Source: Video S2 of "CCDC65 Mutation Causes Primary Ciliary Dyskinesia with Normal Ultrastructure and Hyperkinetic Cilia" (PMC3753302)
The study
The authors look for the genetic cause of primary ciliary dyskinesia (PCD), an inherited disorder of cilia function, in one family, and examine cilia in the patient's nasal cells and in cultured human airway cells in which the gene is silenced. CCDC65 is the human counterpart of an algal protein of the nexin-dynein regulatory complex, proposed to regulate the motors that drive cilia.

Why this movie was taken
It shows living nasal epithelial cells brushed from the PCD patient, who carries a homozygous two-base deletion in CCDC65, suspended in culture medium. Methods for patient samples: inverted phase contrast microscope, 400× magnification, room temperature, within 10 minutes of collection, 120 frames per second for 3 s. There is no fluorescent marker; grey levels are phase contrast only. Single panel with a black border. This is the reduced-speed version of Video S1; the methods mention playback at 1/8 speed, but the exact factor for this file is not stated. No clock or scale bar is visible.

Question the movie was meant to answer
Do the cilia on these cells move, and if so, what is their beating pattern?

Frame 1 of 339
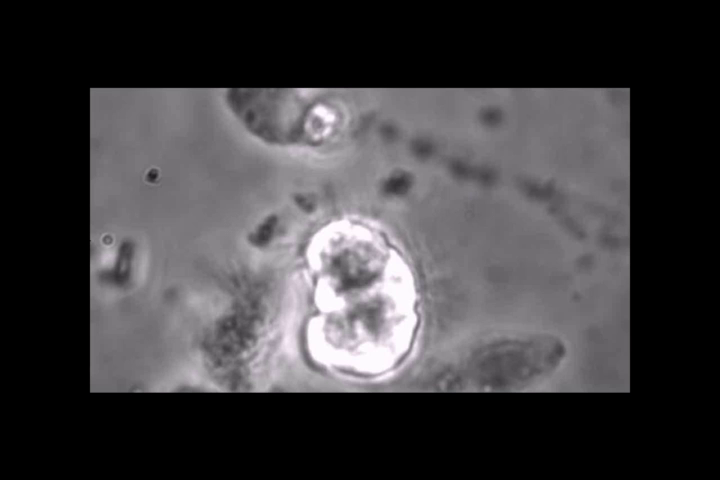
These airway epithelial cells, brushed from the patient's nose, grow cilia, a few micrometres long, from their apical surface. In a healthy airway about 200 per cell beat at roughly 10 Hz, each with a fast effective stroke and a curled recovery stroke, and together they drive mucus toward the throat. Each cilium contains nine doublet microtubules around a central pair. Dynein arms slide neighbouring doublets, and the nexin-dynein regulatory complex links doublets, helping convert sliding into bending and controlling which dyneins are active. Its algal counterpart suggests CCDC65 belongs to this regulator, so the patient's deletion tests whether cilia can still beat, and with what waveform, when the regulator is probably impaired but the motors may remain.

The patient's cells have built cilia: fine hairs fringe the upper and right margins of the rounded, two-lobed cell or cell pair at the centre, and a denser tuft projects from the granular cell beside it. So loss of CCDC65 function, if complete, has not abolished ciliary assembly. The rounding probably reflects detachment from the epithelium, and the intense brightness is partly phase halo, so it says little about cell health. One frame cannot distinguish beating from immotile cilia; the following frames must.

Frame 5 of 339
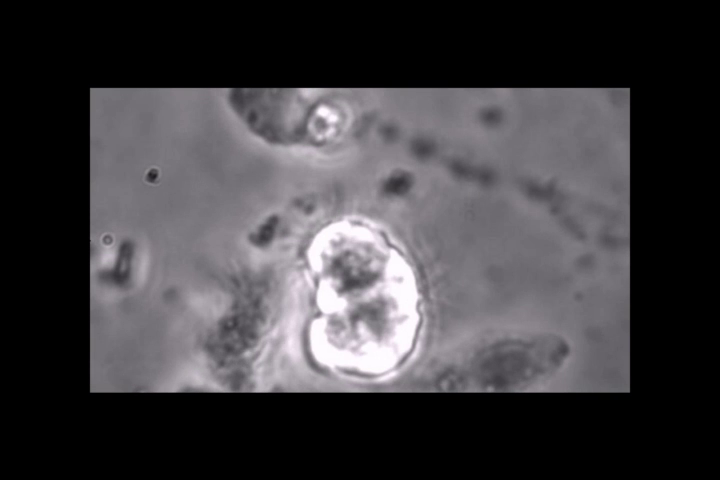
The cilia probably changed position here, but one step cannot yet show a beat. The hairs along the right margin of the central cell pair go from a blurred fringe to more distinct, straighter strands pointing outward, and those at its upper edge also look rearranged. Dynein-driven bending could do this, and motors may well survive loss of the regulator, but a slight focus shift or passive sway would look similar. The change comes all at once after nearly identical images, probably repeated by the slowed playback, so the preceding stillness does not mean the cilia paused.

The central pair, the granular cell and the cells above and below right also move slightly in the same direction. Cells pushed by their own cilia would be expected to move independently, so this shared shift more likely reflects drift of the medium or movement of the sample. Any beating must be judged relative to each cell's own surface.

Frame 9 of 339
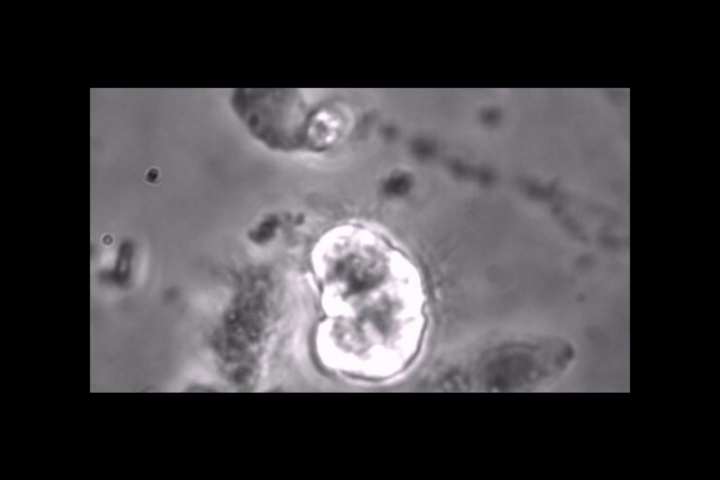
The cilia are probably bending actively, because loose material beside them moves differently from the cells. Small dark particles near the upper-left shoulder of the central pair shift down and slightly back toward a larger clump, which tilts, while the pair itself moves the opposite way sideways, toward its ciliated right margin. Uniform drift would carry particles and cells together, so the particles are more likely being pushed by local ciliary flow or pulled by cilia they touch. On the pair's upper edge, faint hairs resolve into short, separate strands, and those on the right margin also change their lean. The change is spread over two steps, so more than one position is sampled, but no cilium can yet be followed through a full stroke and return.

This fits dynein motors still working without a fully functional regulator, though rate and waveform remain unknown. The neighbouring cells keep moving in roughly the same direction as the pair, so that shared motion still reads as drift or sample movement.

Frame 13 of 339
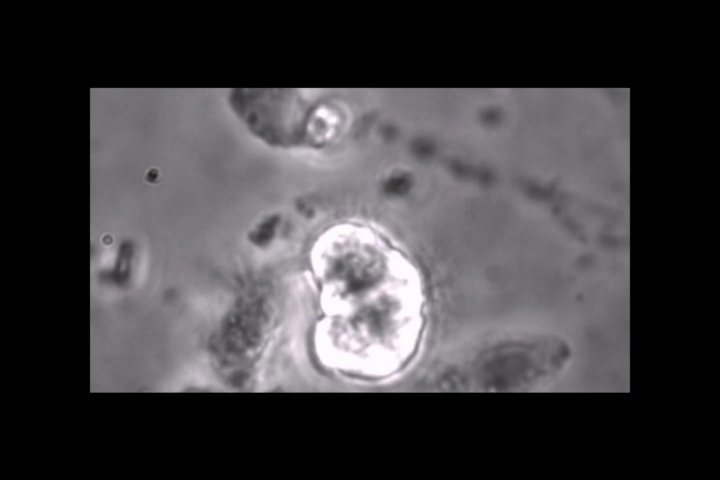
The patient's cilia are moving, and the strongest evidence is that loose material beside them now goes back the way it came. The small dark particles by the upper-left shoulder of the central pair, which had moved down toward the larger clump, rise over two steps and swing up toward the ciliated top, while a fainter piece stays near the clump. This to-and-fro, opposite in sideways direction to the cells, fits repeated pushing by cilia, with dynein still bending axonemes.

Along the right margin the separate, outward strands merge again into a blurred fringe, as in frame 1, while strands on the top stand more upright. This may be part of a stroke cycle, but focus could contribute, and no single cilium can be traced, so waveform and frequency stay open.

The central pair and its neighbours also shift back together, so the earlier drift reading needs correcting: this is a shared back-and-forth, probably vibration or fluid sloshing, though cilia-driven rocking of attached cells is possible.

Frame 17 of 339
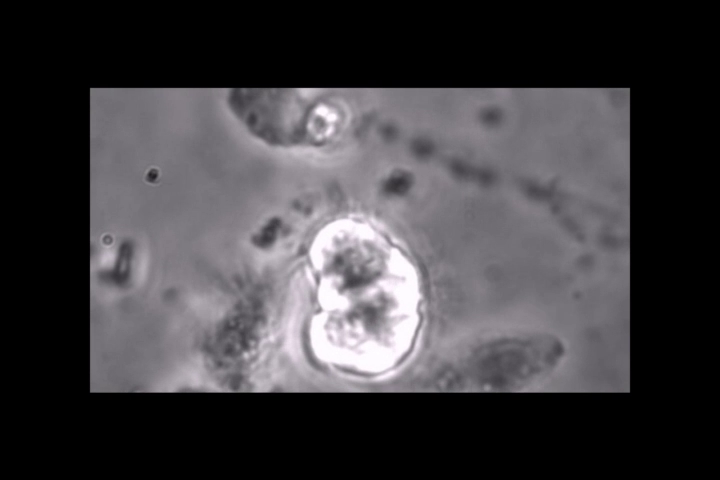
The patient's cilia keep stirring the medium right around the cells, and nearby pieces now go separate ways. By the central pair's upper-left shoulder, the larger clump first stays almost still, then moves toward the pair and closes on its fainter companion. A wisp near the smaller particles moves out above the ciliated top, and a dark spot, either a particle or bunched cilia, appears against the shoulder. Such divergent paths over about a cell's width fit local ciliary pushing, with dyneins still active, better than uniform flow.

The pair moves up and slightly sideways, and its neighbours also shift, while the distant out-of-focus chain and isolated specks barely move. This weakens the earlier vibration reading unless those objects are on the optics: fluid sloshing or cilia rocking loosely held cells now fits better.

Hairs on the right margin fade and the granular cell's tuft looks more splayed, but neither shows a traceable stroke, so waveform remains unknown.

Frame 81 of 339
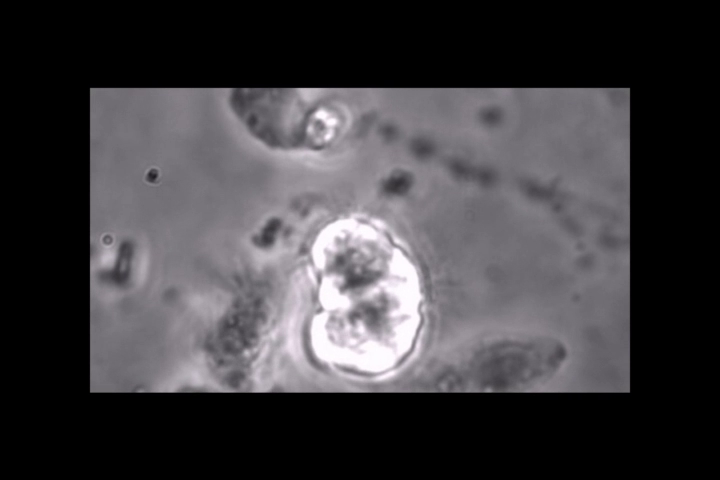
The patient's cilia are still beating many strokes later, so dynein motors keep cycling even though the nexin-dynein regulator is probably impaired. The small particles at the central pair's upper-left shoulder lie low near the clump, rise toward the ciliated top, drop back as two dots, linger, then begin to rise again. The pair rocks too while distant specks stay still, so the whole sample is not vibrating, but this rocking alone cannot tell ciliary forces from fluid sloshing.

The right-margin cilia go from a blurred fringe to separate, nearly straight strands, with little curl visible. That suggests a stiff, shallow beat; reduced amplitude is reported in a defect of another regulator subunit, DRC1 [PMC9298917]. Still, no single cilium can be followed through its whole stroke.

The clump rocks but, like the particles, remains near the same shoulder, so there is little visible net transport; the debris may be tethered. The frame 17 "stirring" now looks more like one phase of this repeated to-and-fro motion.

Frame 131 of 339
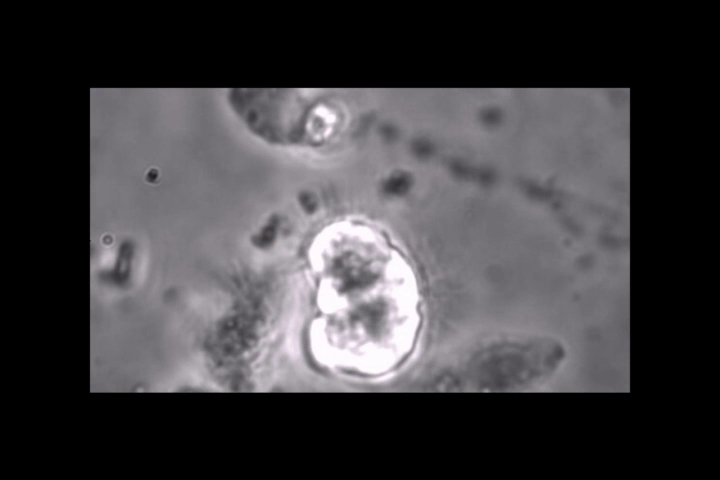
The patient's cilia keep up a repetitive beat, so their dyneins still switch and reset; what is probably impaired is how sliding is shaped into a bend. The particles at the central pair's upper-left shoulder stay near the ciliated top, drop quickly to two dots by the clump, linger, then swing back up about 12 file frames after the last peak. A new image appears every two file frames, so this cycle spans about six images. If each image is one exposure at 120 per second, that is roughly 20 Hz, so the beat is not slow; healthy nasal cilia average about 12 Hz at room temperature [PMC8305583].

Both swings look quick, without the clear fast and slow strokes that drive transport, though debris motion is only a proxy and is sampled only about six times per cycle. Cilia on the top and right margin remain short, mostly straight strands, supporting a stiff beat, and the clump rocks without being carried away.

Late in the cycle the pair's interior pattern changes abruptly, too fast for organelle rearrangement. Very similar patterns appeared briefly in earlier cycles, near frames 65 and 97, so the pair is probably tilting to and fro as it rocks, not rolling to a new position.

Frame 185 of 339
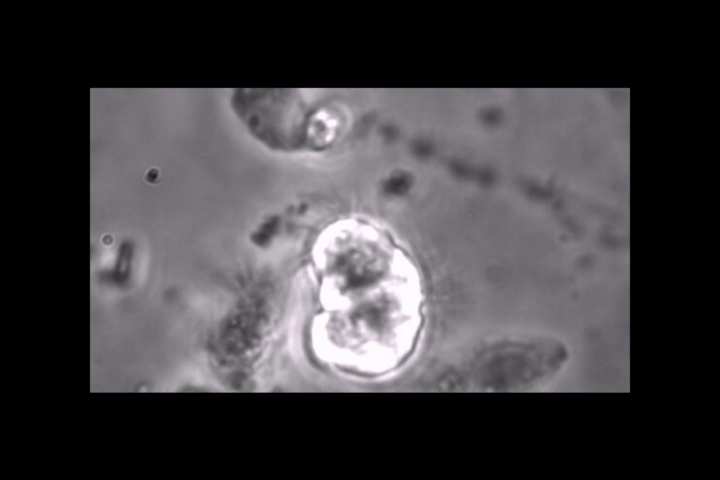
The patient's cilia sustain their beat without visible fatigue, so the axonemes still have working dyneins and enough energy. What seems limited is the useful work. The particles at the central pair's upper-left shoulder rise to the ciliated top, drop back as two dots, make a smaller rise, and drop again along about the same short path, while distant specks stay put and the clump only rocks nearby. Rises and falls are both quick and look alike, although with only a few images per cycle small differences in speed would be missed.

The two rises are only about 8 file frames apart, compared with 12 before, and the second is incomplete. So my earlier "steady" was too firm: the particles do not follow every stroke in the same way, perhaps because their contact with the cilia varies. Two of the images here are also held for twice the usual time, so this short interval is a poor measure of frequency.

The pair's interior returns near frame 167 to almost the pattern of frames 131–133, and shows other patterns between. The cells are therefore tilting back and forth with their rocking, with no sign of a lasting roll.

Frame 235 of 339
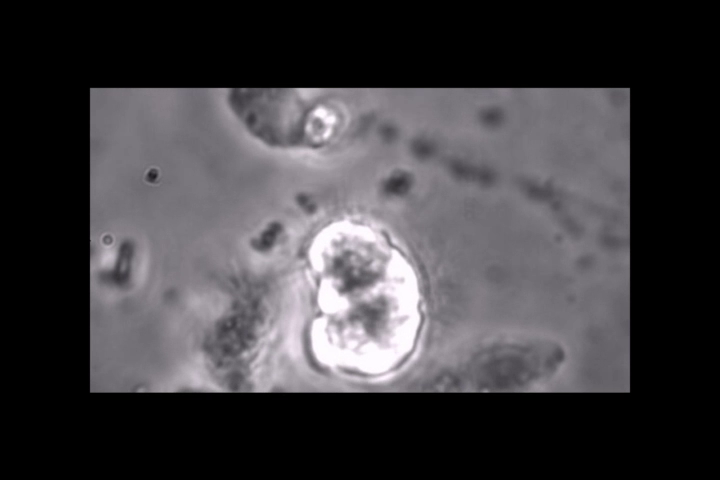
The patient's cilia keep beating, but they now move the nearby clump less than before: its rocking becomes shallower from about frame 195 to 230. As it weakens, the clump settles slightly lower, toward the granular cell, by a little more than half of one earlier swing. It may have lost some contact with the beating cilia, or cilia pushing on it may have fallen out of step; a change in attachment would also explain the small lasting shift. The smaller particles at the pair's upper-left shoulder keep cycling, so dyneins there still have fuel and can still reverse the bend.

In the last cycle the particles stay near the ciliated top and low by the clump for about equal times, switching quickly both ways, with peaks about 12 file frames apart again. This does not establish a symmetric stroke, because debris can lag behind cilia or be held by them.

The top-edge cilia change from fine upright hairs to a short, dense fringe without visible curl, consistent with stiff bending, though they may also tilt out of focus. The lower lobe's pattern changes in the last step, back to nearly the frame 131 view, as expected from repeated tilting.

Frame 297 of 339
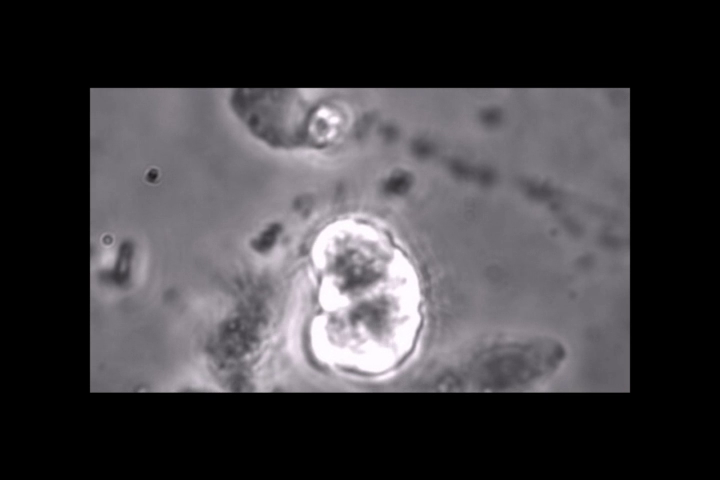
The patient's cilia still beat, and the cell pair they are anchored to rocks back and forth, so dynein force is probably being spent in place. In this cycle the pair dips slightly as the particles drop from the ciliated top to two dots beside the clump, then recovers as they rise. Dark spots appear in the bright region between the lobes only around this dip and then fade, as expected if the cells tilt. The same interior view accompanied earlier dips, near frames 91 and 123, and the pattern at frame 297 nearly matches frame 131, so the tilt is repeated and reversible.

The particles stay low for more than half of this cycle, which lasts about 14–18 file frames depending on the phase used, so the near-equal halves at frame 235 were not a reliable sign of a symmetric stroke. The drop and rise are still both quick. Top and right-margin cilia again appear as nearly straight strands, supporting stiff bending. The clump has regained its strong rocking around its slightly shifted position, so force still reaches it, but it is not being carried away.

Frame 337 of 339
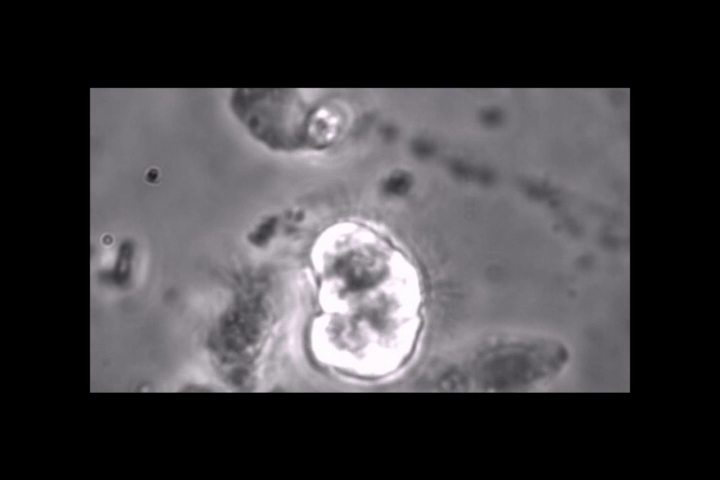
The patient's cilia are still beating at the end of the recording, and the cell pair keeps rocking reversibly. As the pair dips, dark spots return between its lobes and the lower lobe shows a pale ring. As it recovers, the interior goes back to almost the frame 297 pattern, so the cells rock without rolling progressively over this interval. The interior changes again in the last image, as the particles return to separate dots beside the clump.

Rise and fall of the particles each take only a few file frames, still with no clear fast effective and slow recovery stroke. Right-margin cilia shift from a faint fringe to straight, splayed strands, and the clump swings strongly but is not carried off.

Overall, motility survives this mutation. A stiff beat with little visible transport fits dyneins working without proper nexin-dynein regulation; other patients, with defects in the regulator subunit DRC1, also have motile cilia with reduced amplitude [PMC9298917]. Without a traceable cilium or a normal nasal sample filmed the same way, however, the waveform and cause remain inferences.

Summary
Ciliary dyneins slide neighbouring doublets. Structural links and the nexin-dynein regulator, of which CCDC65 is a core subunit [PMC6678824], help turn that sliding into an ordered bend, and a forward stroke stronger than the return moves fluid. The patient's cells have built cilia (frame 1), and these keep moving throughout. Beside the central cell pair, small particles leave the ciliated top and return from frames 1–17 onward, most often every 12 file frames, and are still cycling at 297–337. The nearby clump and the cell pair each swing about 20 times, roughly once per 16 file frames. So there are at least two local rhythms, not one shared beat. The clump's rocking weakens around frames 195–230 and it settles slightly toward the granular cell, then rocks strongly again. The pair's interior pattern changes as it rocks but keeps returning (frames 65, 131, 167, 237, 297), so it tilts back and forth without a lasting roll. The motors work, but the visible effect is mostly back-and-forth. Poor bend regulation probably contributes; tethering may too.

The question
Partly answered. The cilia very probably move actively: particles, clump and cells oscillate repeatedly while isolated specks stay still. Near-straight strands on the top and right margins (frames 81, 297, 337) suggest a stiff, shallow beat with little curl, but no cilium can be followed through a full stroke. A new image appears about every two file frames, giving six to eight positions per cycle, so stroke symmetry cannot be judged well. The file covers only about a third of the loop played in the normal-speed version and runs about eight times slower, which fits one exposure at 120 per second for each new image. The rhythms are then about 15 Hz for clump and pair and about 20 Hz for particles, compared with about 12 Hz for healthy nasal cilia at room temperature [PMC8305583]. The beat is therefore not slow and may be faster than normal, though debris and cells are only proxies. The study's cultured human tracheal cells give a comparison: control cilia sweep wide, curling arcs at about 5 Hz, while CCDC65-silenced cilia look straighter and cycle at about 11 Hz, on the same timing assumption. That supports a link between CCDC65 loss and a fast, stiff beat, but it is one field each, of another cell type.

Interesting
1. The clump rocks less around frames 195–230, shifts by a little more than half a swing, then resumes strongly. Cilia may lose and regain contact with it, or fall out of step with one another. The change is clear; the cause is uncertain. Faster imaging of individual cilia and the clump together would separate these.

2. The small particles keep returning to nearly the same place (frames 1, 235, 337), and the clump shifts only slightly. They may be held by mucus or cilia, which would mimic failed transport. Confidence in the return is high, in tethering moderate. Mucus staining, gentle washing and free tracer beads beside patient and healthy cells would test it.

3. Neighbouring cells shift sideways together with the central pair throughout, while the isolated specks stay still and the out-of-focus chain hardly moves. Shared fluid, mucus strands or cilia on several cells could couple them; sloshing is not excluded. Confidence is high for shared motion, low for its cause. Tracking free beads between the cells, then repeating after mucus removal or dynein inhibition, would test it.

